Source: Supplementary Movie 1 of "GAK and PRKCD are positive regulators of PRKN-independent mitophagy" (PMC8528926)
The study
The authors screen lipid-binding proteins in cultured human U2OS cells for a role in mitophagy (delivery of mitochondria to lysosomes) set off by the iron chelator deferiprone (DFP), and follow up candidates including the kinase GAK.

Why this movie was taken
To look at mitochondria live when GAK kinase activity is blocked. U2OS IMLS cells carry EGFP-mCherry fused to a mitochondrial matrix targeting sequence: yellow at neutral pH, red only in acidic compartments, where EGFP is quenched. Four panels of different cells: Control (top left), DFP (top right), GAKc (bottom left; inactive control compound, 10 µM), GAKi (bottom right; GAK inhibitor SGC-GAK-1, 10 µM). Treatment was 24 h, DFP 1 mM; the text indicates that the two lower panels also received DFP, though their labels do not say so. Live widefield imaging, 58 frames, printed clock 0 to 10.03 min (about 10.6 s per frame if evenly spaced). Scale bar 10 µm.

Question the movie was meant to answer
How do the mitochondrial network and the red-only structures look and behave under each treatment?

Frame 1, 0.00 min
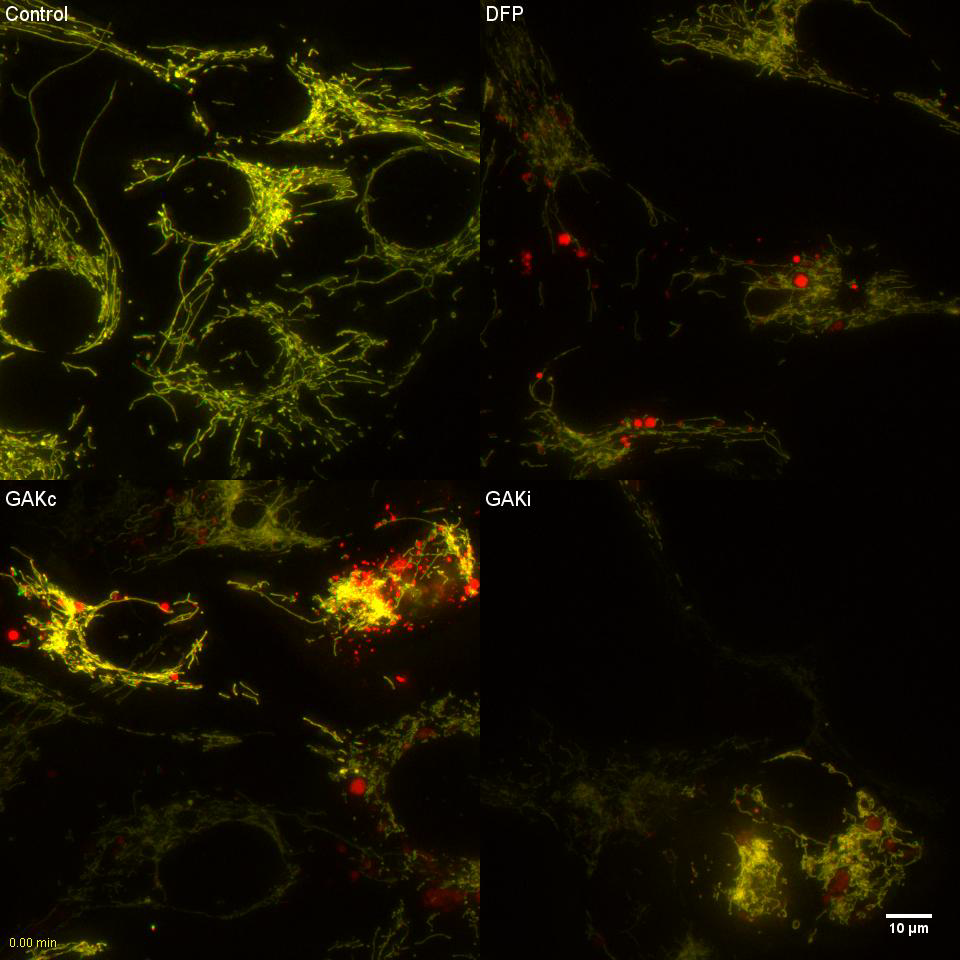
These U2OS cells carry EGFP-mCherry in the mitochondrial matrix, so the reporter follows mitochondria from the network to the lysosome. Mitochondria normally form tubules that move along microtubules, fuse and divide. In mitophagy, an autophagosome encloses a piece and fuses with a lysosome, where acid quenches EGFP while mCherry persists. Iron chelation by DFP is known to trigger this without needing PINK1/Parkin [PMC3981094]. GAK is best known for helping uncoat clathrin vesicles; the test is whether its kinase activity also matters here. Drugs have acted for 24 h, so the movie samples an established state, not its onset.

Control cells keep long, branching tubules around the nucleus and out into the periphery, with almost no mCherry-only bodies. DFP cells retain thin filaments but hold round mCherry-only bodies up to about 2.5 µm, probably lysosomes loaded with mitochondrial material. GAKc cells also contain them, abundantly in one cell, alongside extended tubules. In GAKi, strongly labelled mitochondria gather into two dense, curled and looped clumps, in one or two cells, with a few mCherry-rich bodies among them that are dimmer and up to about 4 µm across. Acidic delivery is therefore not abolished, but network organisation looks altered. Reporter levels vary greatly between cells, so brightness alone cannot rank mitophagy.

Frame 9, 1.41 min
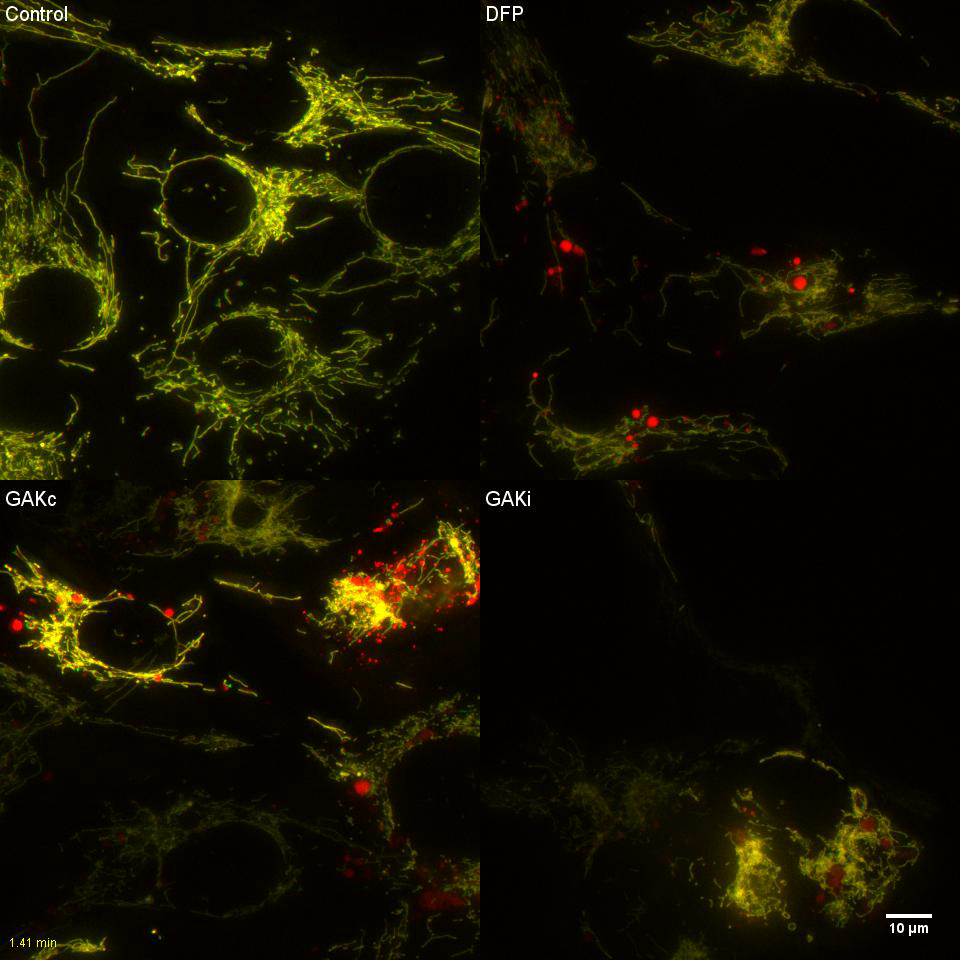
Mitochondria remodel within this minute and a half in all four conditions, while the mCherry-only bodies mostly persist, as expected if the reporter is held in stable acidic compartments. Control tubules bend and shift, and the lowest complete cell shows more short pieces at its edge; fission probably contributes, but tubules leaving focus could look similar. Paired red and green edges on moving mitochondria probably reflect sequential channel capture, not acidification.

In DFP cells, the large bodies stay round and move only about 1–2 µm; two that were nearly touching separate, so contact did not mean fusion. Smaller bodies rearrange more, consistent with lysosomal transport along microtubules. GAKc cells show the same mixture.

In GAKi cells, the dense clumps keep their overall outline and their large bodies barely move, yet loose strands beside the nucleus rearrange into a nearly continuous arc. The mitochondria are therefore clustered but not frozen. No new acidic delivery can be identified.

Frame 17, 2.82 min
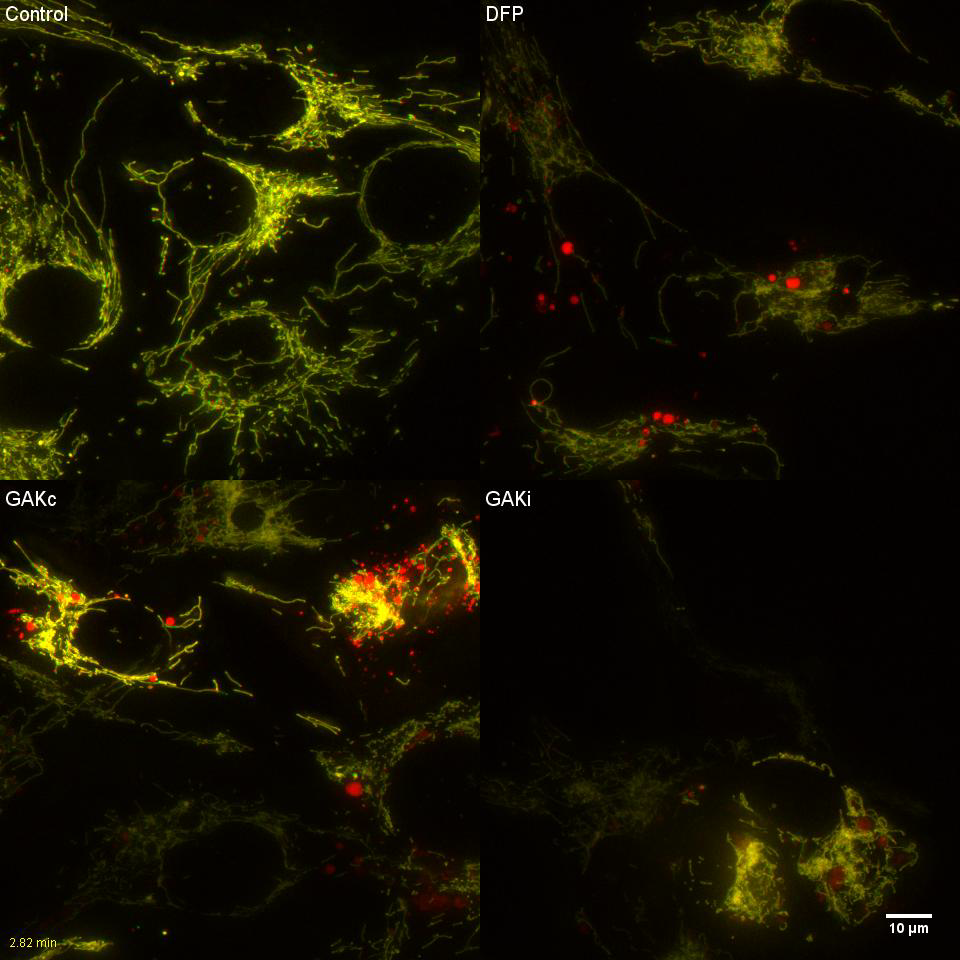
Organelle transport continues in every condition, and the large acidic bodies keep their mCherry-only state while moving. In the lower DFP cell, the two large bodies meet by about 1.9 min; the smaller rolls over the larger to its far side and back, and the pair ends 3–5 µm further along the mitochondrial bundle, still distinguishable. This suggests docking rather than completed fusion. In the same cell, two arms of an open mitochondrial loop meet at about 1.8 min and close into a neutral-pH ring, while a small acidic body beside it slides from the ring's top to its base. The ring is probably a self-looped mitochondrion; proximity does not show engulfment.

The lowest complete control cell now has longer radial tubules at its edge, which weakens the earlier suggestion of fission and favours reversible remodelling or focus changes. GAKc bodies also shift by a few micrometres.

In GAKi, the clumps and their large bodies stay put and the perinuclear arc becomes more beaded. Between 1.41 and 1.94 min, two small mCherry-rich bodies run 6–10 µm outward from the loose strands beside the nucleus, one covering about 9 µm within 10 s. Such speed suits a microtubule motor, so inhibition has not stopped all transport.

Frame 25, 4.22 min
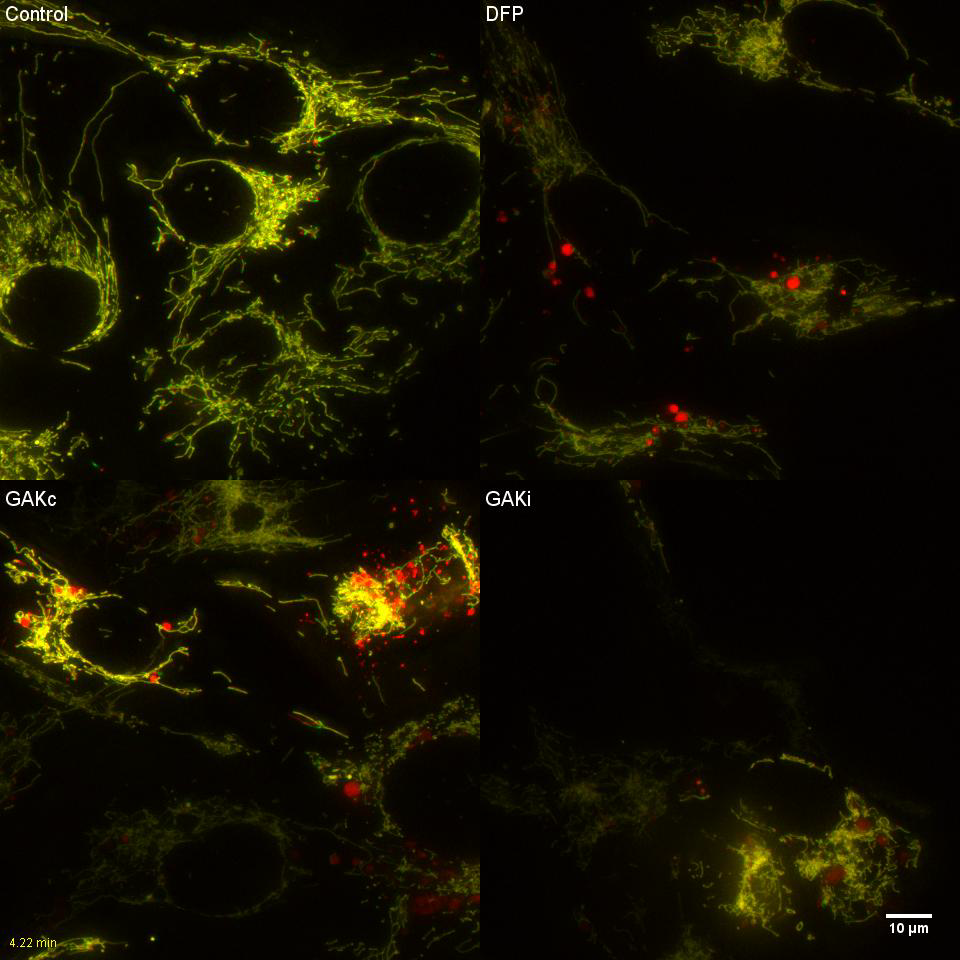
Mitochondria and acidic bodies keep moving along largely separate paths, and no neutral-pH mitochondrion can be followed into an mCherry-only state. In the lower DFP cell, the ring keeps its EGFP while the small acidic body leaves its base soon after 3.0 min. This favours a self-looped mitochondrion over cargo being engulfed. The two large bodies come apart to about 7 µm between centres at 3.3 min, meet again by 3.7 min and roll round each other, ending about 3 µm further on without merging. Their contact is therefore reversible rather than stable docking. In the upper-left cell, smaller bodies move several micrometres closer to a nearly stationary large one, consistent with microtubule transport of lysosomes.

Control tubules still bend and regroup, and one peripheral cluster appears to separate from the lowest complete cell's network, through fission or loss of focus. GAKc bodies shift only slightly.

In GAKi, strands around the clumps rearrange and the perinuclear arc shows a gap, yet the large bodies hold position. The two small bodies that left the perinuclear strands now linger beside a short mitochondrion that repeatedly bends and straightens near the dimmer network. Their traced path suggests they still belong to the strongly labelled cell.

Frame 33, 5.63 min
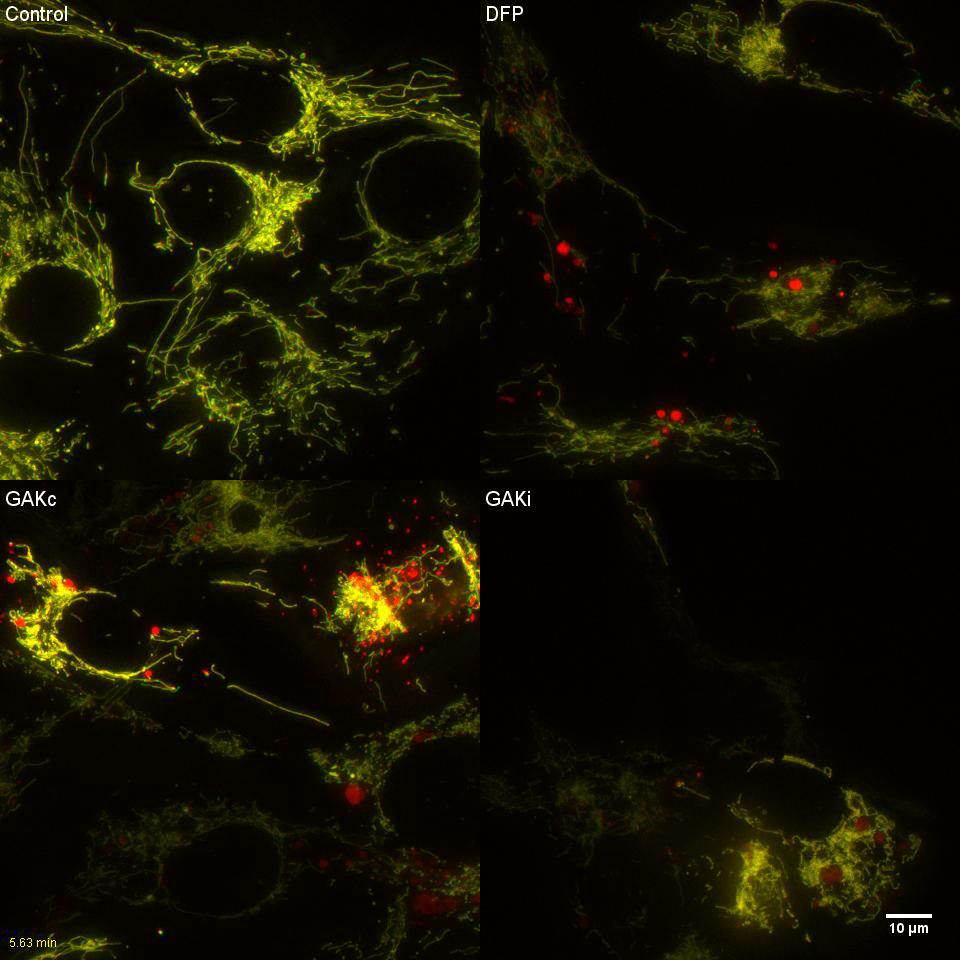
Microtubule-based transport probably drives most of this interval's change, pulling mitochondria both outward and inward. In Control, a side branch of the bundle above the lowest complete cell swings out and lengthens to about 13 µm, and its tip reaches the left-hand cell's network at 5.3 min. A free tip is visible before contact, so the branch comes from the right-hand bundle; contact does not show fusion. Below it, tubules joining one peripheral group to the lowest cell's perinuclear network disappear, leaving the group as an island, through fission or loss of focus.

In the lower DFP cell, the two large acidic bodies part again by about 1 µm. The looped mitochondrion opens at about 4.9 min into a curved tubule and keeps its EGFP, further supporting self-looping.

In GAKc, a folded mitochondrion springs open within about 10 s of 4.22 min into a straight strand about 18 µm long. By 4.9 min a short neighbour lies end to end with it, making a continuous strand of about 24 µm, as fusion would. The strongly labelled left cell drifts nearly 2 µm, which accounts for most of the 2–3 µm shift of its perinuclear acidic body.

GAKi clumps and their large bodies again hold position, while loose strands still rearrange. No new acidic delivery is visible.

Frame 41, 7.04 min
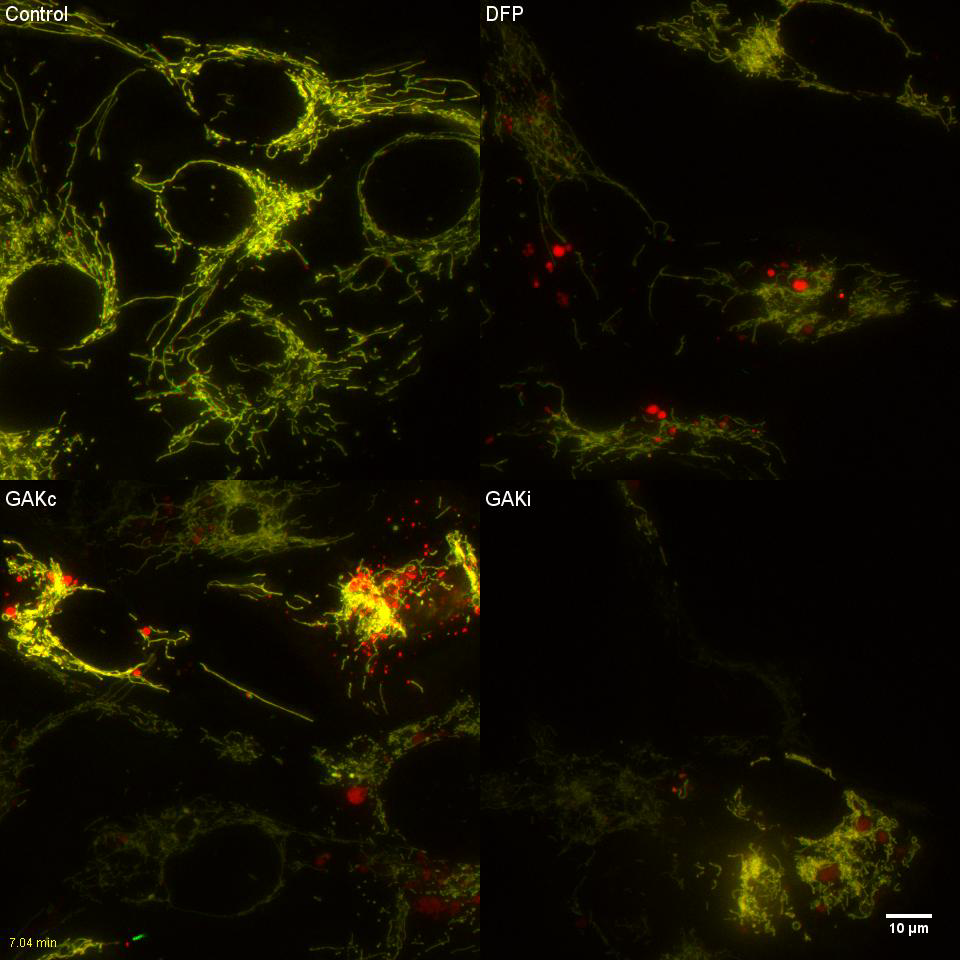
Whole-cell movement and intracellular transport both shift mitochondria here. The strongly labelled GAKc cell on the left carries its tubules and two perinuclear acidic bodies about 2 µm the same way while the cells below stay put. The long straight mitochondrion nearby gains a second short piece at its end facing that cell at about 6.2 min, reaching about 27 µm, and its far end slides 3–4 µm the same way; end-to-end fusion plus motor pulling would explain both. A small body joins it and stays beside it. This body is relatively rich in mCherry but clearly keeps EGFP, so it is not a fully acidic compartment; it could be a mitochondrial fragment or a vesicle not yet acidified.

In the lower DFP cell, the two large acidic bodies move a few micrometres and touch again, apparently rolling around each other since the larger now leads. They stay distinct, so repeated contact without full fusion remains the best reading.

The taut control tubule slackens into a curve, as if tension eased, and its lower neighbour's radial tubules spread out again.

In GAKi, a mitochondrion beside the small acidic bodies folds into a curl but keeps EGFP, and a perinuclear strand breaks up or leaves focus. The clumps and large bodies hold position.

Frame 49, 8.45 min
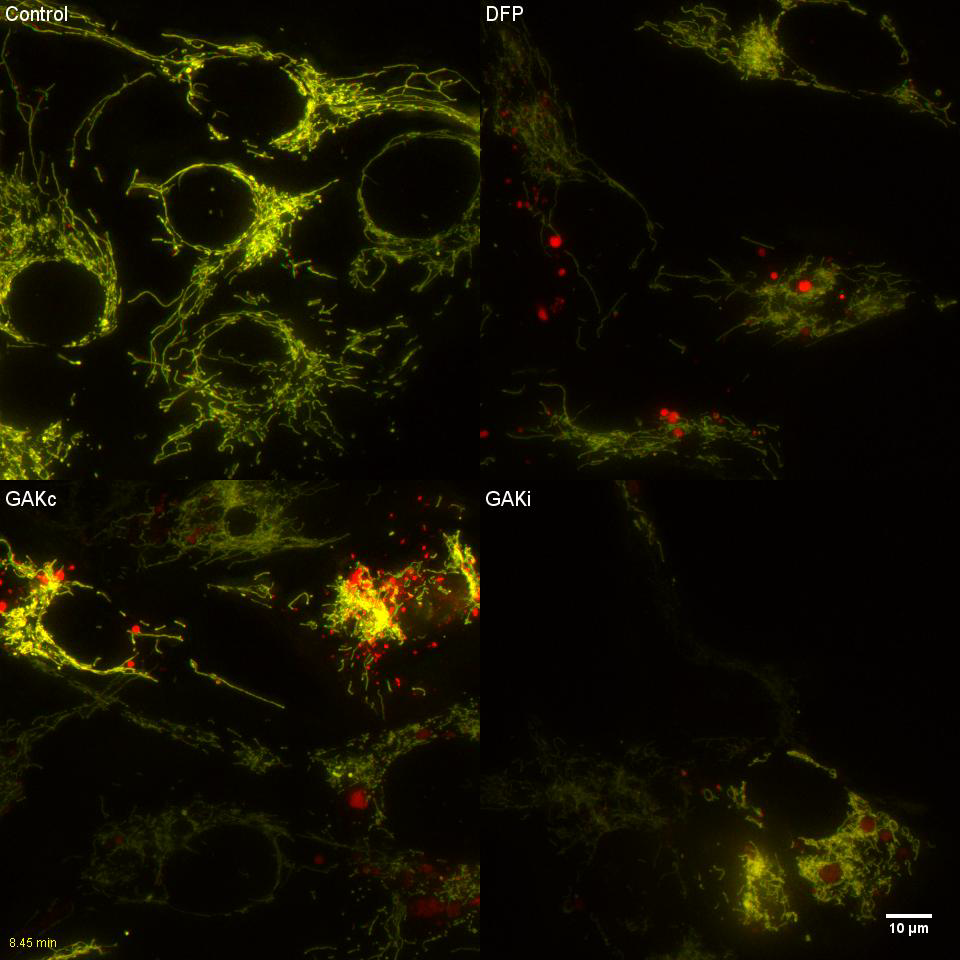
Mitochondria are still being pulled and released, and their contacts prove temporary. In Control, the slack branch spanning two networks loses its left-hand contact and keeps a wavy free end still rooted in the right-hand bundle; the movie cannot tell whether its tip had ever fused.

In GAKc, the left cell drifts about another 2 µm. The long mitochondrion slides the same way, its rear advancing about 7 µm but its front only 2 µm, so it shortens and kinks, as if pushed or folding. The small EGFP-positive body moves about 7 µm, keeping its distance from the rear. That favours attachment over chance overlap, but does not show engulfment.

In DFP, the paired acidic bodies swap order without merging, supporting rolling, while small bodies around the upper-left cell's large one rearrange again.

In GAKi, the curled mitochondrion stretches at 7.2 min into a tubule about 9 µm long that reaches the perinuclear strands, recoils, and loops around a small acidic body. That body then escapes, running about 12 µm back toward the strands within 20 s, and the mitochondrion, still EGFP-positive, follows as a small ring. Encirclement thus ends in release, and both probably belong to the strongly labelled cell. The clumps and their large bodies hold position.

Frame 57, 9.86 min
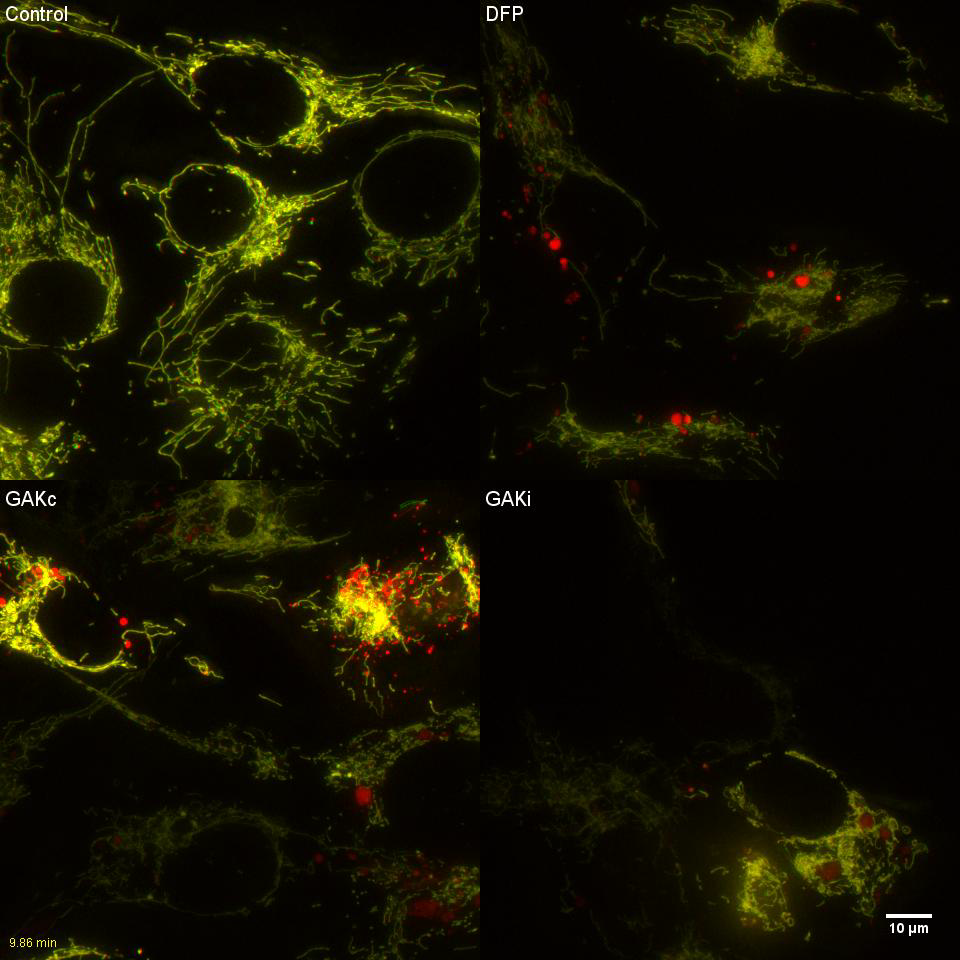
Mitochondria recoil and stretch again, still without a traceable conversion to mCherry-only. In GAKc, the long mitochondrion is already crumpling at its front when, between about 8.8 and 9.0 min, a gap opens near its rear. A straight piece about 5 µm long stays where the rear had been, while the rest collapses within about half a minute into a folded coil about 9 µm long. Fission with release of tension fits this best. The left cell's two perinuclear acidic bodies draw together to about 5 µm, spread to 9 µm, then close to 5 µm again within one 10 s step. Cell drift cannot explain that, so they are also transported individually.

In Control, the branch that had reached toward the left-hand cell pulls back within 10 s of 8.45 min and folds into a short fork on the right-hand bundle.

In DFP, small acidic bodies regroup around the upper-left cell's large one. In the lower cell, one of the paired bodies darts about 8 µm away near 9.0 min and is back in contact within 20 s, still distinct.

In GAKi, the lower-left clump looks looser, perhaps partly from focus, and a strand now joins the other clump to the loose strands along the nucleus. Its large bodies barely move: inhibited cells retain flexible mitochondria around nearly stationary acidic compartments.

